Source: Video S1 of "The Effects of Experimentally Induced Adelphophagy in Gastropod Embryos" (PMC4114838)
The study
In some calyptraeids embryos eat their siblings inside the egg capsule; in others they normally hatch as feeding, swimming larvae. Using three species of the second kind, the authors crush some embryos and test whether this affects size, size variation and body proportions of the surviving siblings.

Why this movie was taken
It shows live behaviour behind the treatment. Untagged Crepidula cf. marginalis embryos, probably about the head vesicle stage (capsules were collected 7-8 days after laying), were removed from their capsules into a small petri dish, and a suspension of smashed embryos from another capsule was added. Embryos have a shell and a velum with two ciliated lobes; loose particles are sibling yolk and tissue. The view appears to be ordinary transmitted light, without fluorescent markers. A text card opens the file, followed by several single-panel sequences; many frames are repeats. No clock or scale bar is evident in the supplied frames, and the frame interval is not stated. Shells are about 290-330 µm long at hatching.

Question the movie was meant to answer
How, if at all, do the embryos interact with the suspended particles, and which parts of the body are involved?

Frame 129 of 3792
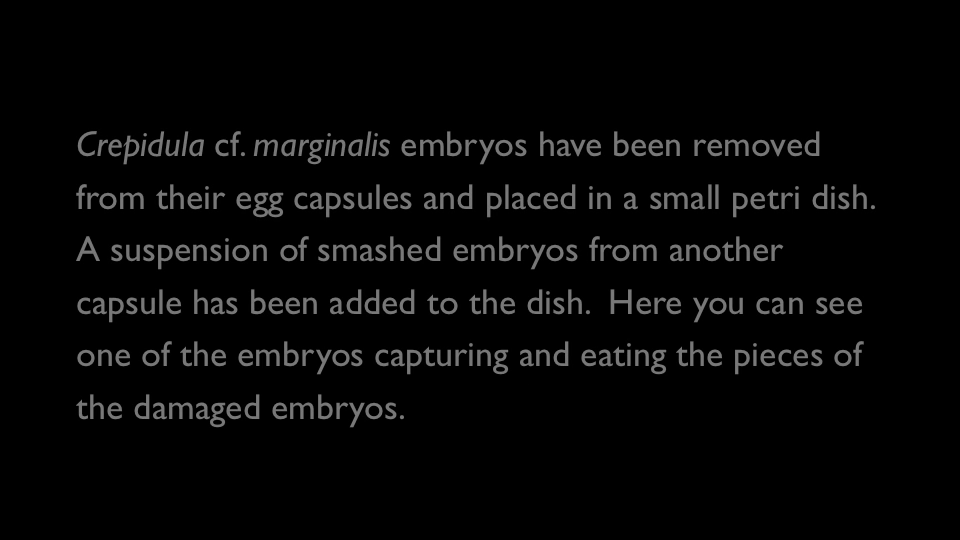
The system is a late-stage snail embryo, a pre-hatching veliger living on the yolk its mother packed into the egg. In this species siblings normally share a capsule without eating one another and hatch as swimming, feeding larvae. The apparatus for that later life is already forming: a shell, and a velum whose two lobes carry cilia. In other gastropod veligers, long preoral cilia drive swimming and sweep particles toward shorter postoral cilia; between the two bands, a ciliated food groove carries captured particles to the mouth, and the oesophagus passes them to the stomach. The foot lies just behind the mouth and often helps carry away rejected material.

The experiment asks whether this machinery works before hatching, when the particles are yolk and tissue from crushed embryos. If it does, a species that does not normally eat its siblings could still gain nutrition from those that die.

No embryo is visible yet, so its physiological state cannot be judged. The opening card says that an embryo captures and eats the fragments, but that is the authors' statement, still to be checked. Convincing evidence would be particles carried along the velum, entering the mouth and reaching the gut, since ciliary currents alone can gather debris without ingestion.

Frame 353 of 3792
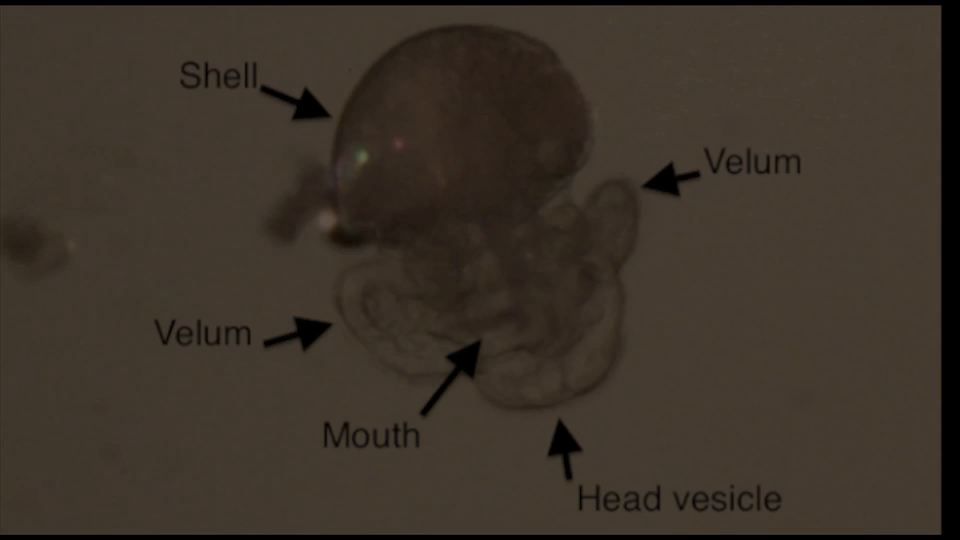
The embryo has already built the body plan needed for feeding while it still carries its own yolk. The labelled animal extends a pale, thin-walled velar lobe on each side of its head, with the mouth between them, so particles collected along either lobe would have a short route to it. Behind the head, the shell encloses a much denser visceral mass, probably because the large midgut cells are still packed with maternal yolk. That density could make newly swallowed yolk hard to distinguish in the gut.

The prominent head vesicle supports the expected pre-hatching stage; in other calyptraeids this swelling of thin head ectoderm is temporary and regresses before hatching.

Sibling fragments lie beside the shell margin and farther away, but none can be seen in the mouth. The dimmed view does not resolve cilia, and a single view cannot show their beat, so the anatomy makes feeding plausible but capture and ingestion remain undemonstrated.

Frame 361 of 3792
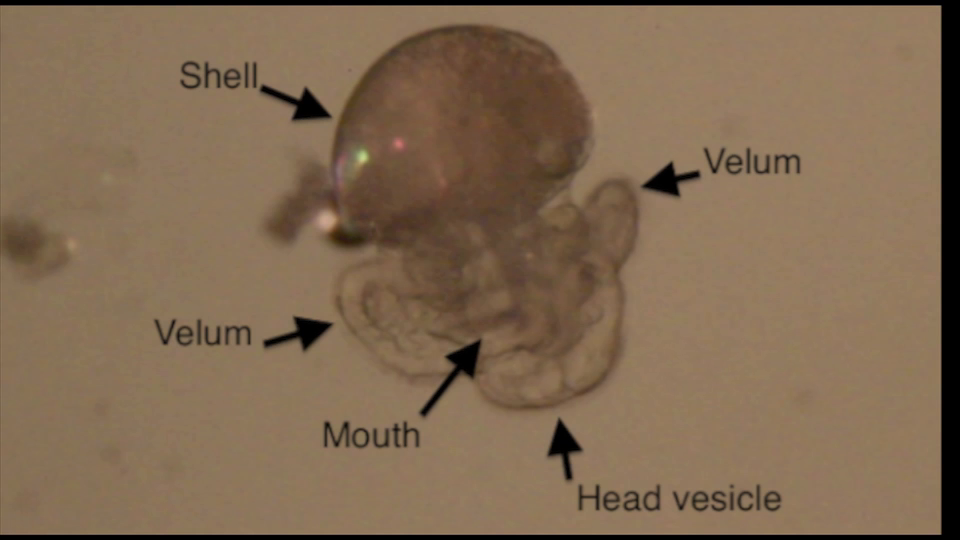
The embryo shows no change in posture over this interval: the velar lobes, head vesicle and mouth region keep the same outlines, and the sibling fragments beside the shell stay in place. Even the loose fragments are motionless, so this is probably a held, labelled still brightening into view, and it cannot be taken as evidence that the cilia are idle or that the embryo ignores the particles.

The brighter view does support the earlier reading of the anatomy. The velum and head vesicle are thin-walled and translucent, while the tissue within the shell is dense and fairly uniform, as expected if midgut cells still hold maternal yolk. This contrast should make a dark fragment easier to follow across the velum or into the mouth than after it reaches the gut. Cilia remain unresolved even without the dimming, so their activity will probably have to be inferred from particle movement. No capture or swallowing is visible yet.

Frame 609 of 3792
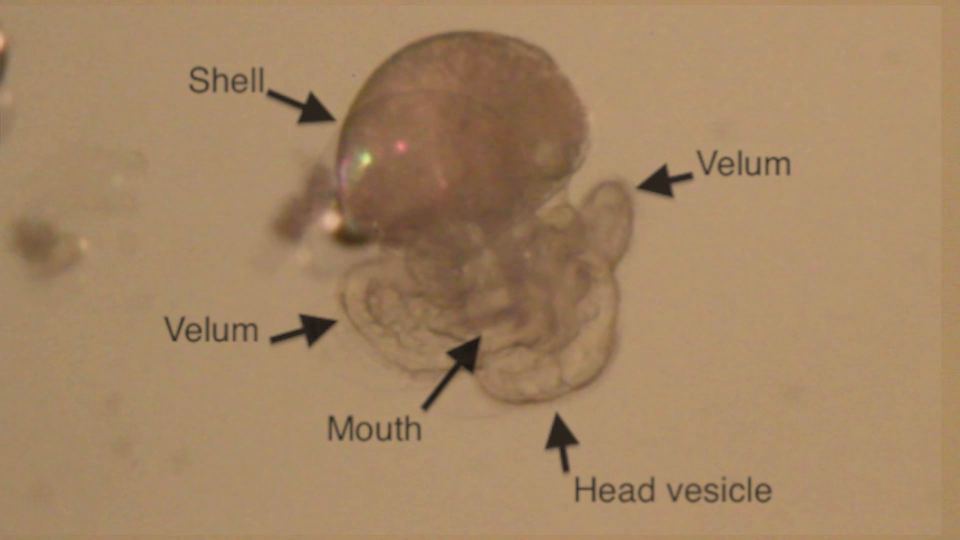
The embryo shows no biological change here. The velar lobes, head vesicle, mouth region and shell keep the same relation to one another, and the sibling fragments beside the shell neither approach nor leave. A live veliger with beating velar cilia would be expected to stir at least some loose particles, so this continued fixity supports the earlier reading of a held still and says nothing about whether the cilia are active.

By the end of the interval the labels are fading and a faint second curved outline lies across the shell, probably a blend into the next sequence, so it should not be taken as shell growth or movement of the embryo. Capture and swallowing are still untested. The useful evidence will come once particles move: whether they travel along the velar edge toward the mouth, and whether they then disappear inside or are carried away.

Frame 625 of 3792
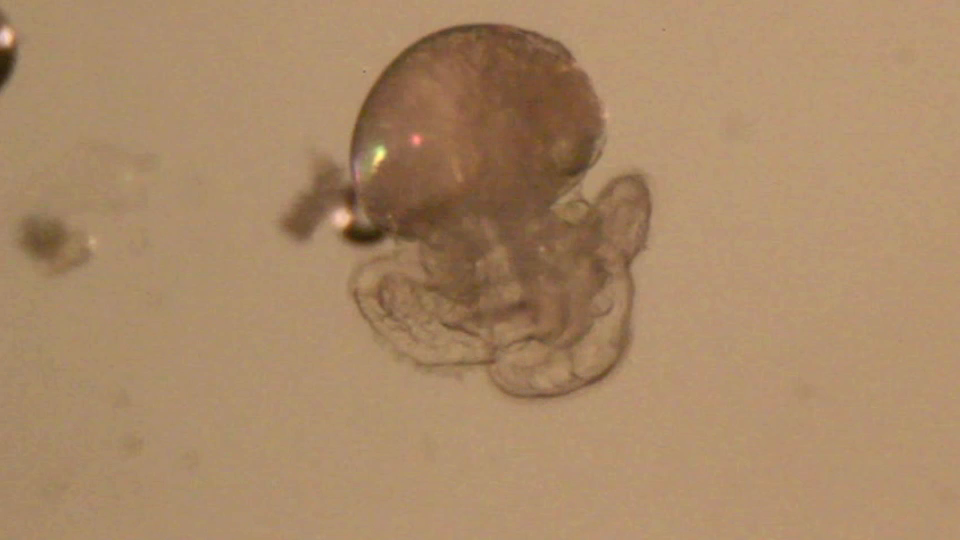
The embryo now shows a fine fringe along the outer edges of its velar lobes, probably the cilia that earlier views did not resolve. In other veligers, the long cilia of the preoral band both swim and drive particles toward the food groove, so a fringe here puts the likely propulsive and collecting machinery in place before hatching. Its presence does not show that it is beating or that the food groove works.

The embryo's apparent jump and change in size are not swimming or growth: the nearby fragments shift with it through the blend between sequences. Once the unlabelled view is clear, the body and fragments hold nearly the same positions over the few frames available. No particle visibly travels along the velum or enters the mouth, so capture and ingestion remain undemonstrated.

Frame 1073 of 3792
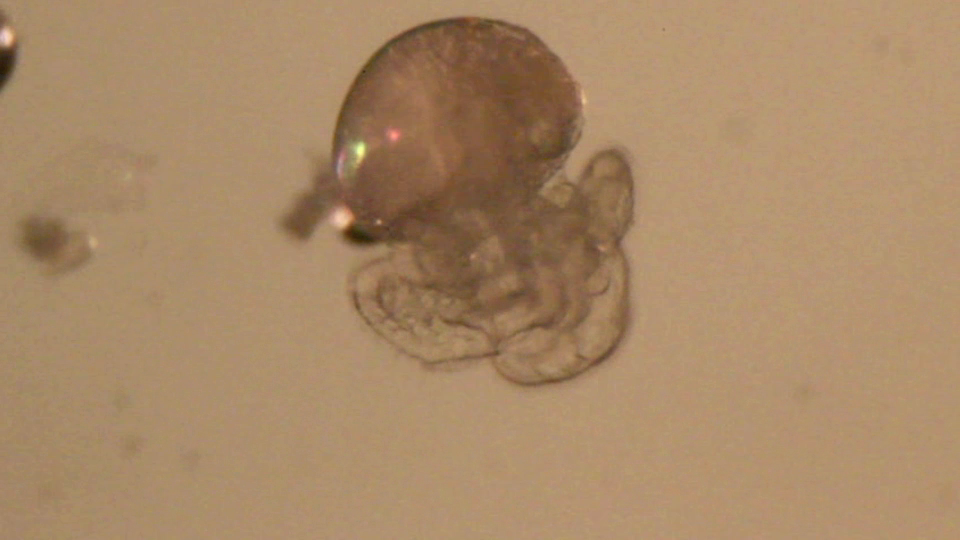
The embryo catches a piece of sibling tissue with one velar lobe, shown at a quarter of true speed. The particle the authors mark ahead of the velum comes straight in, reaches the ciliary fringe of the lobe beside the fragment-bearing shell edge, and stays against it for a few views. It then reappears inside the lobe's outline, on a line parallel to the margin, and creeps along it toward the mouth, still short of it at the end. In Crepidula fornicata larvae two ciliary bands flank a food groove (PMC3867405), so that line is probably the groove. The creep is more than ten times slower than the approach, as expected if a fast current delivers the particle and groove cilia then carry it.

The fringe changes shape from view to view while the tissue beneath it holds still, so the cilia are beating. Single strokes are unresolved; C. fornicata larvae beat at about 95-216 Hz (PMC3867405). A later particle passing wider of the lobe is swept on past the shell and lost, so only those coming within reach are caught.

The shell rocks by about 7% of its width around this nearly stationary lobe. Swallowing is not yet visible.

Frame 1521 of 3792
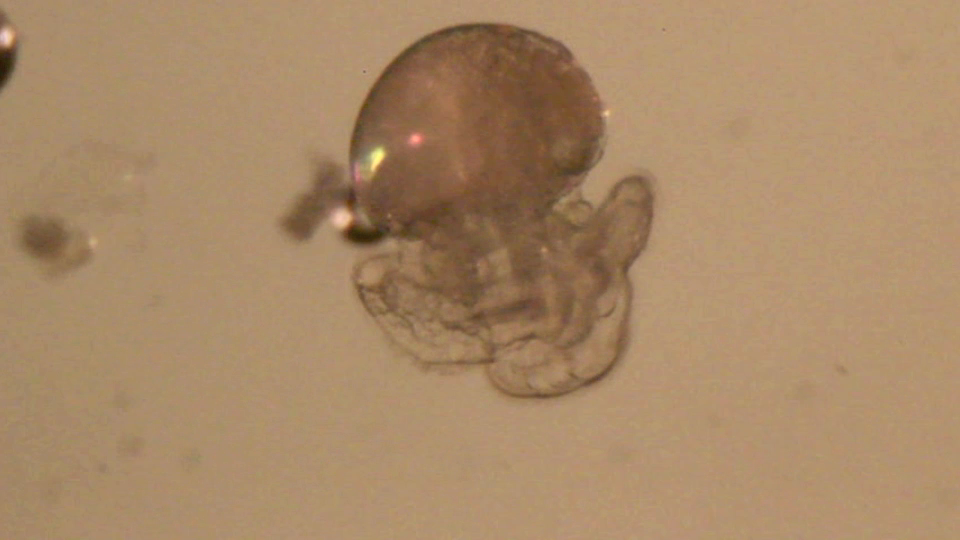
The embryo moves captured sibling tissue to the edge of its mouth and catches more. The first particle keeps creeping along the probable food groove, slowly enough to be followed, until it fades into the darker tissue beside the mouth. The second particle the authors mark then comes in from ahead, touches the ciliary fringe near the midline, and within a few views lies inside the lobe close to the mouth. It advances a little more and then hardly moves, while another small dark spot travels the same groove behind it. Delivery can therefore pause at the mouth while collection continues along the lobe.

Settled debris holds its place as these particles converge on the lobe, so water drawn in by the beating velar cilia explains the approach better than drift in the dish.

The dark streak between the lobes, at the labelled mouth, grows longer and sharper than when the shell last held this same posture. It may be food collecting there, although a fold or the opened mouth in focus could look alike. The shell and far lobe swing outward again while the catching lobe stays still and extended. Passage into the gut is not visible.

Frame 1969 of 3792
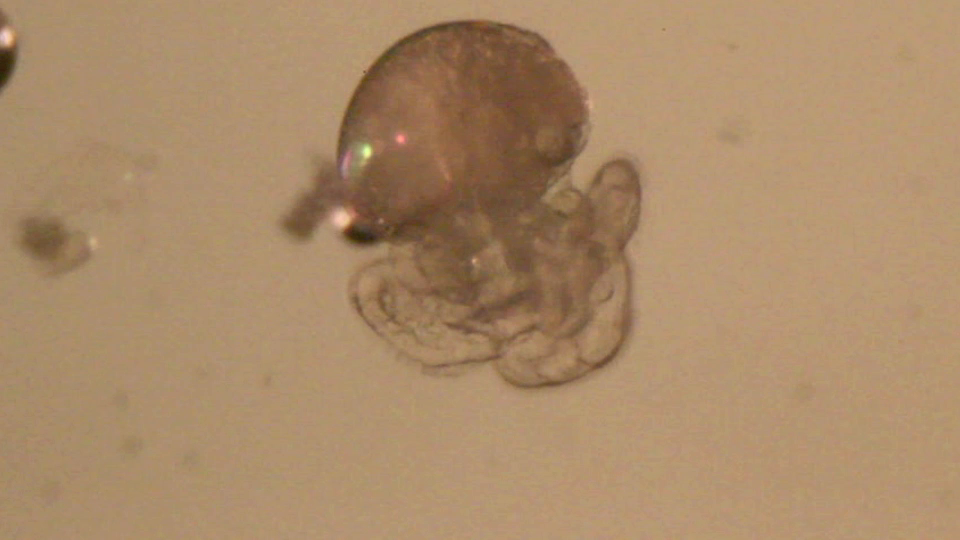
The embryo makes another clear capture with the same velar lobe. The third particle the authors mark ("This one too") is held on screen for the label, then approaches the lobe's outer edge beside the fragment-bearing shell margin. Within a few views it is a dark spot inside the lobe, on the line already followed by earlier particles. It pauses partway, then moves along to the dark tissue at the mouth by the end of the interval. Repeated use of one path supports a food groove rather than chance overlap, and the trailing spot from the previous capture reaches the mouth edge along it too.

In other veligers a particle that crosses the preoral cilia is kept between the two ciliary bands and carried to the mouth, which fits this sequence, although the bands themselves are not resolved. The pause could reflect crowding near the mouth or handling before acceptance.

The shell and far lobe swing partway back while the catching lobe keeps its place. The dark streak at the mouth persists, then softens as the tissue tilts or changes focus. Since a shorter streak was there before any marked capture, part of it is probably mouth tissue. Swallowing is not visible.

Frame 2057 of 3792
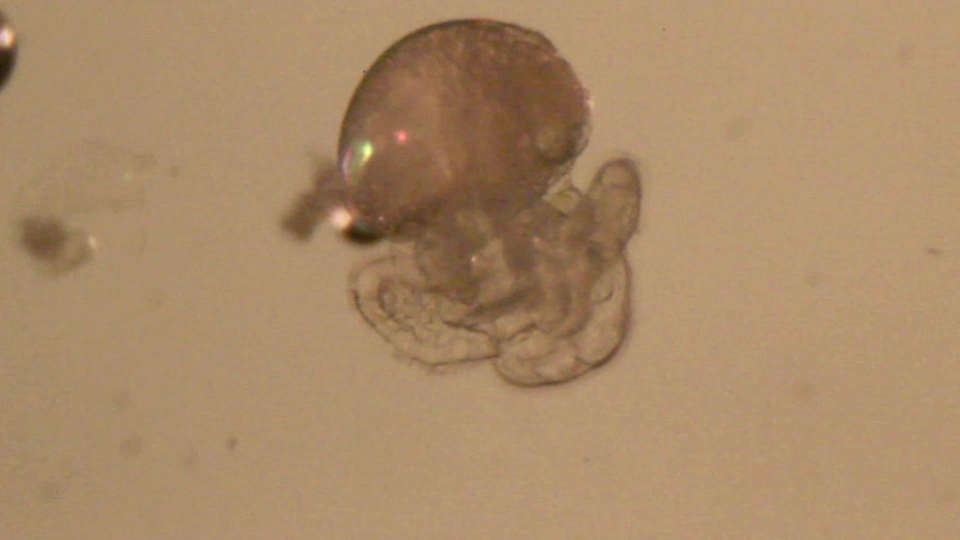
The embryo finishes one delivery while it keeps circulating water past its velum. As the interval opens, the last captured particle fades into the dark tissue at the mouth edge, so its entry cannot be told from simple loss of contrast. No new piece appears on the lobe afterward.

Outside, a small dark particle in open water ahead of the velum moves slowly toward the lobe on the fragment-bearing side, while another beside the shell drifts away. Settled debris hardly shifts. A uniform drift across the dish would not easily produce both paths, whereas cilia that draw water in ahead and throw it back past the shell would, so this agrees with the current already seen delivering particles.

The body is almost still: the rocking has nearly stopped and both lobes stay extended. Cilia can keep beating without muscle contraction, so a quiet body need not mean a stopped current. The approaching particle is still well short of the lobe, so the embryo has not caught it here, and swallowing remains unproven.

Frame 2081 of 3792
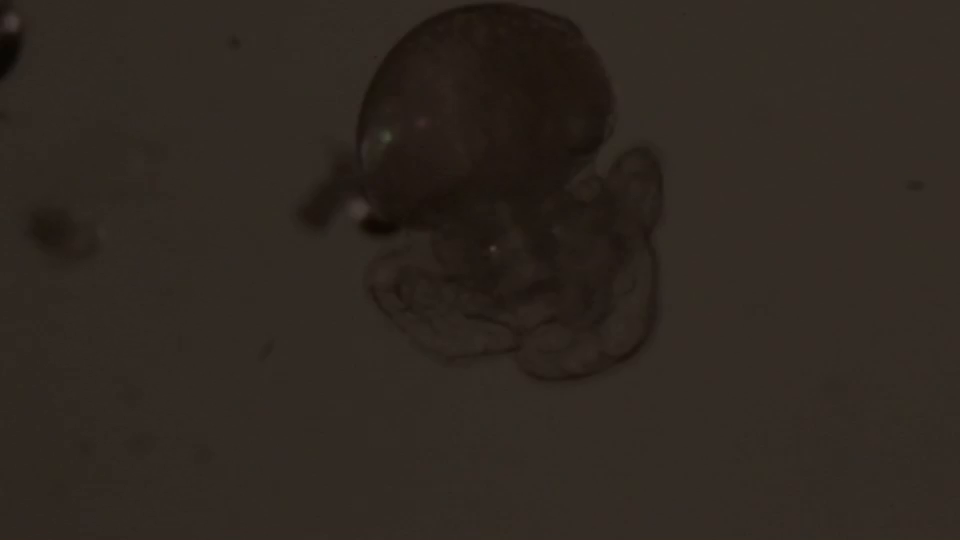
The embryo stays extended and quiet as the slowed sequence ends, and its feeding current still appears to be running. In the last views before the fade, the particle seen approaching keeps moving shellward and slightly inward on the fragment-bearing side, with a clear gap of water to the lobe. Another, off the opposite side, moves inward. Particles closing in from opposite sides are hard to get from one uniform drift, so they favour water drawn toward beating velar cilia.

The view then darkens and a new sequence brightens with the embryo slightly shifted. The shift is therefore a cut, not swimming, and particles on either side of it cannot be joined into one path. No particle reaches the velum here, so this interval adds flow but no further capture.

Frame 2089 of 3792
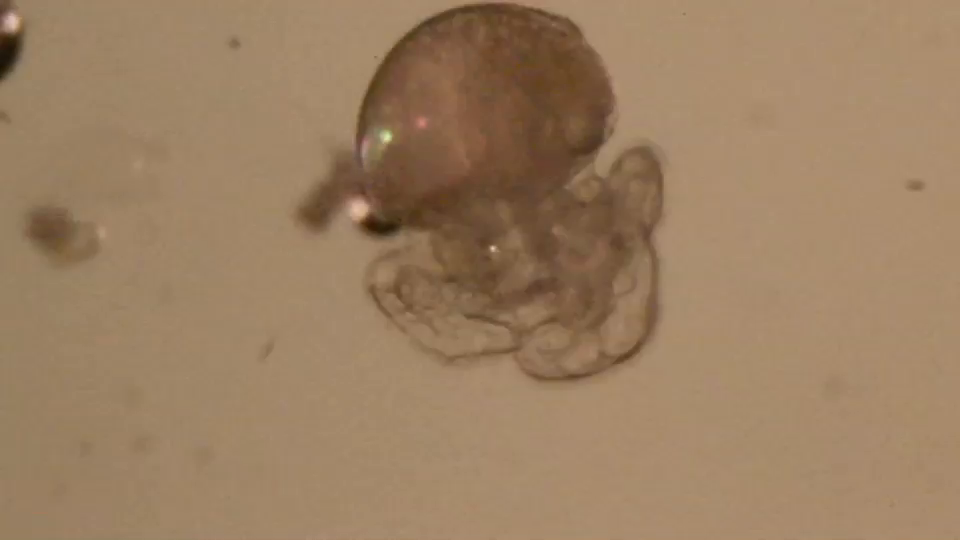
The embryo does not visibly change posture here: both velar lobes stay spread, the shell keeps its angle to the head, and nearby particles hold their places as the view brightens. Since even particles in open water are fixed, this is probably the opening of another sequence over a few nearly identical frames, so it says nothing about whether the cilia are beating.

The brighter view again shows thin, clear velar lobes in front of a dense visceral mass, probably midgut cells still rich in maternal yolk. The dark streak between the lobes persists without lengthening or moving inward, which still favours a fold or the mouth region over food in transit. No particle contacts the velum or enters the mouth.

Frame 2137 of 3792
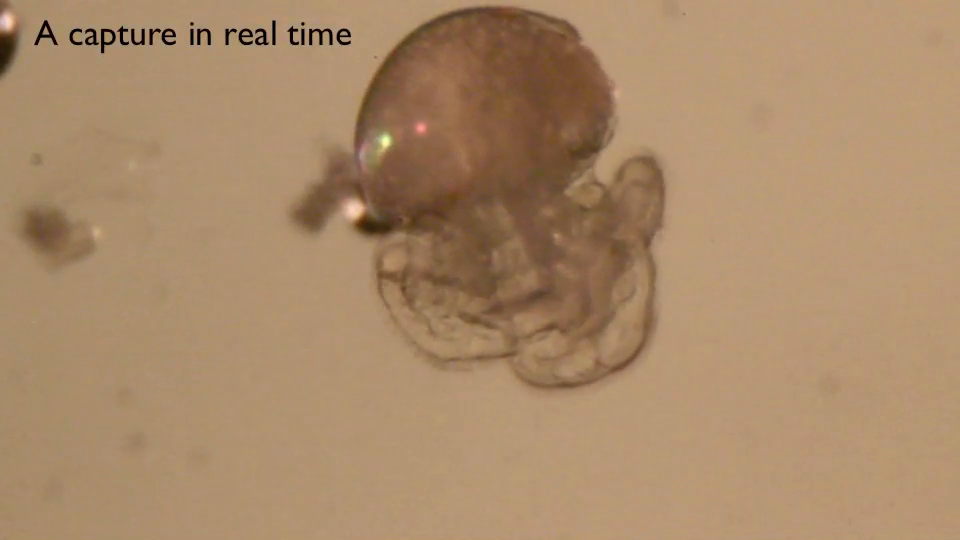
The embryo drives water past its velum, and particles passing outside its reach show the current's shape. One comes in from open water on the side of the lobe held up beside the shell, heading toward the animal. It then turns sharply shellward before touching and leaves along the shell, covering more distance in each successive view. On the other side a second particle is carried outward and away. Settled debris stays put. Assuming each is one particle throughout, a curved, accelerating path on one side and an outward path on the other are hard to get from uniform drift in the dish. In other veligers, the preoral effective stroke throws water backward like this, and only particles passing within reach of the cilia are caught, as in the captures already seen.

The body rocks slightly and returns. Late on, the lobe on the fragment-bearing side looks rounder and drawn in, probably from velar muscle contraction or tilt. The label announces a capture in real time, but this particle escapes and nothing enters the mouth in these views.

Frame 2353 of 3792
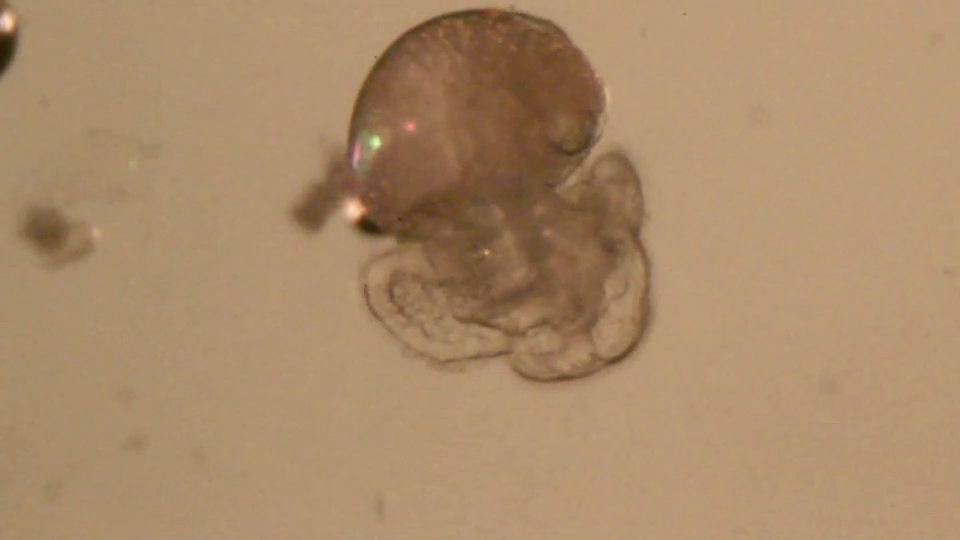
The embryo makes the announced capture, now at true speed. A particle ahead of the velum moves toward the fringe of the lobe beside the fragment-bearing shell edge, and shortly afterward a dark spot appears inside that lobe. A second spot seems to join it. The spot then moves steadily along the line used by the earlier captures and merges with the dark tissue at the mouth by the end. Such a path, reached from open water and followed to the mouth edge, is what a food groove should produce; the instant of contact is too brief to resolve, and swallowing is not seen. Other particles cross ahead of the velum without being caught.

The far velar lobe, the ciliated finger held up beside the shell, lengthens away from it, then shortens and folds back, hiding the pale yellowish body at the shell margin. Velar muscle is the likely cause, since settled debris stays put, though body tilt contributes. The dark spot at the base of this lobe was there in earlier sequences, so it is probably an eyespot or fold and no delivered particle. The catching lobe keeps its place meanwhile, so one lobe can contract while the other feeds.

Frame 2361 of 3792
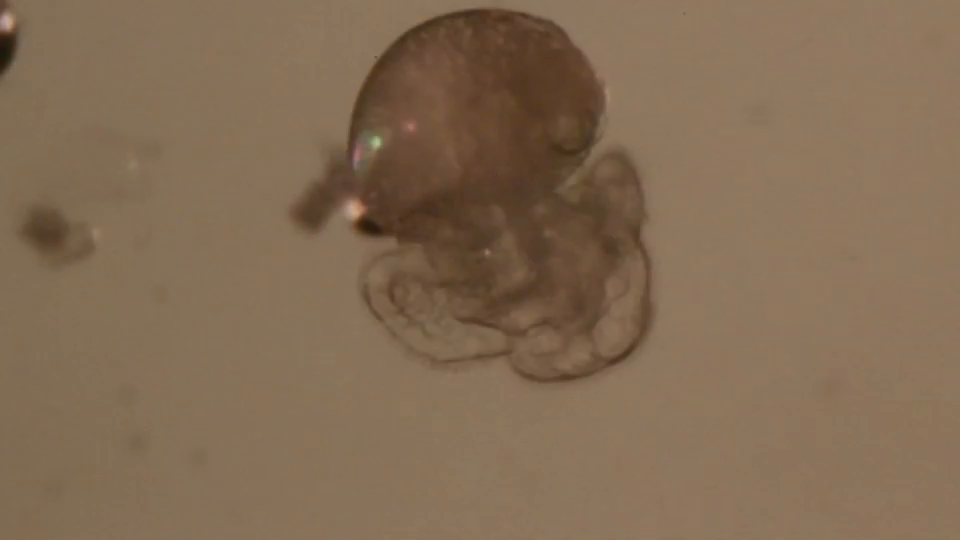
The embryo holds its posture over these few frames: the far velar lobe stays folded close to the shell and the catching lobe stays spread, so the contraction that closed the gap beside the shell has not yet relaxed. The view is dimming, probably as this sequence ends, so the fainter ciliary fringe and the loss of the faintest specks cannot be read as cilia stopping or particles being collected.

The piece just carried along the catching lobe is no longer distinct from the dark tissue beside the mouth, so whether it is held there or taken in cannot be told. In other veligers, cilia of the mouth and oesophagus would carry accepted food onward. The dark spot at the base of the folded lobe keeps its place and shape, as a fixed eyespot or fold would. This sequence therefore closes with a capture delivered to the mouth edge and no visible swallowing.

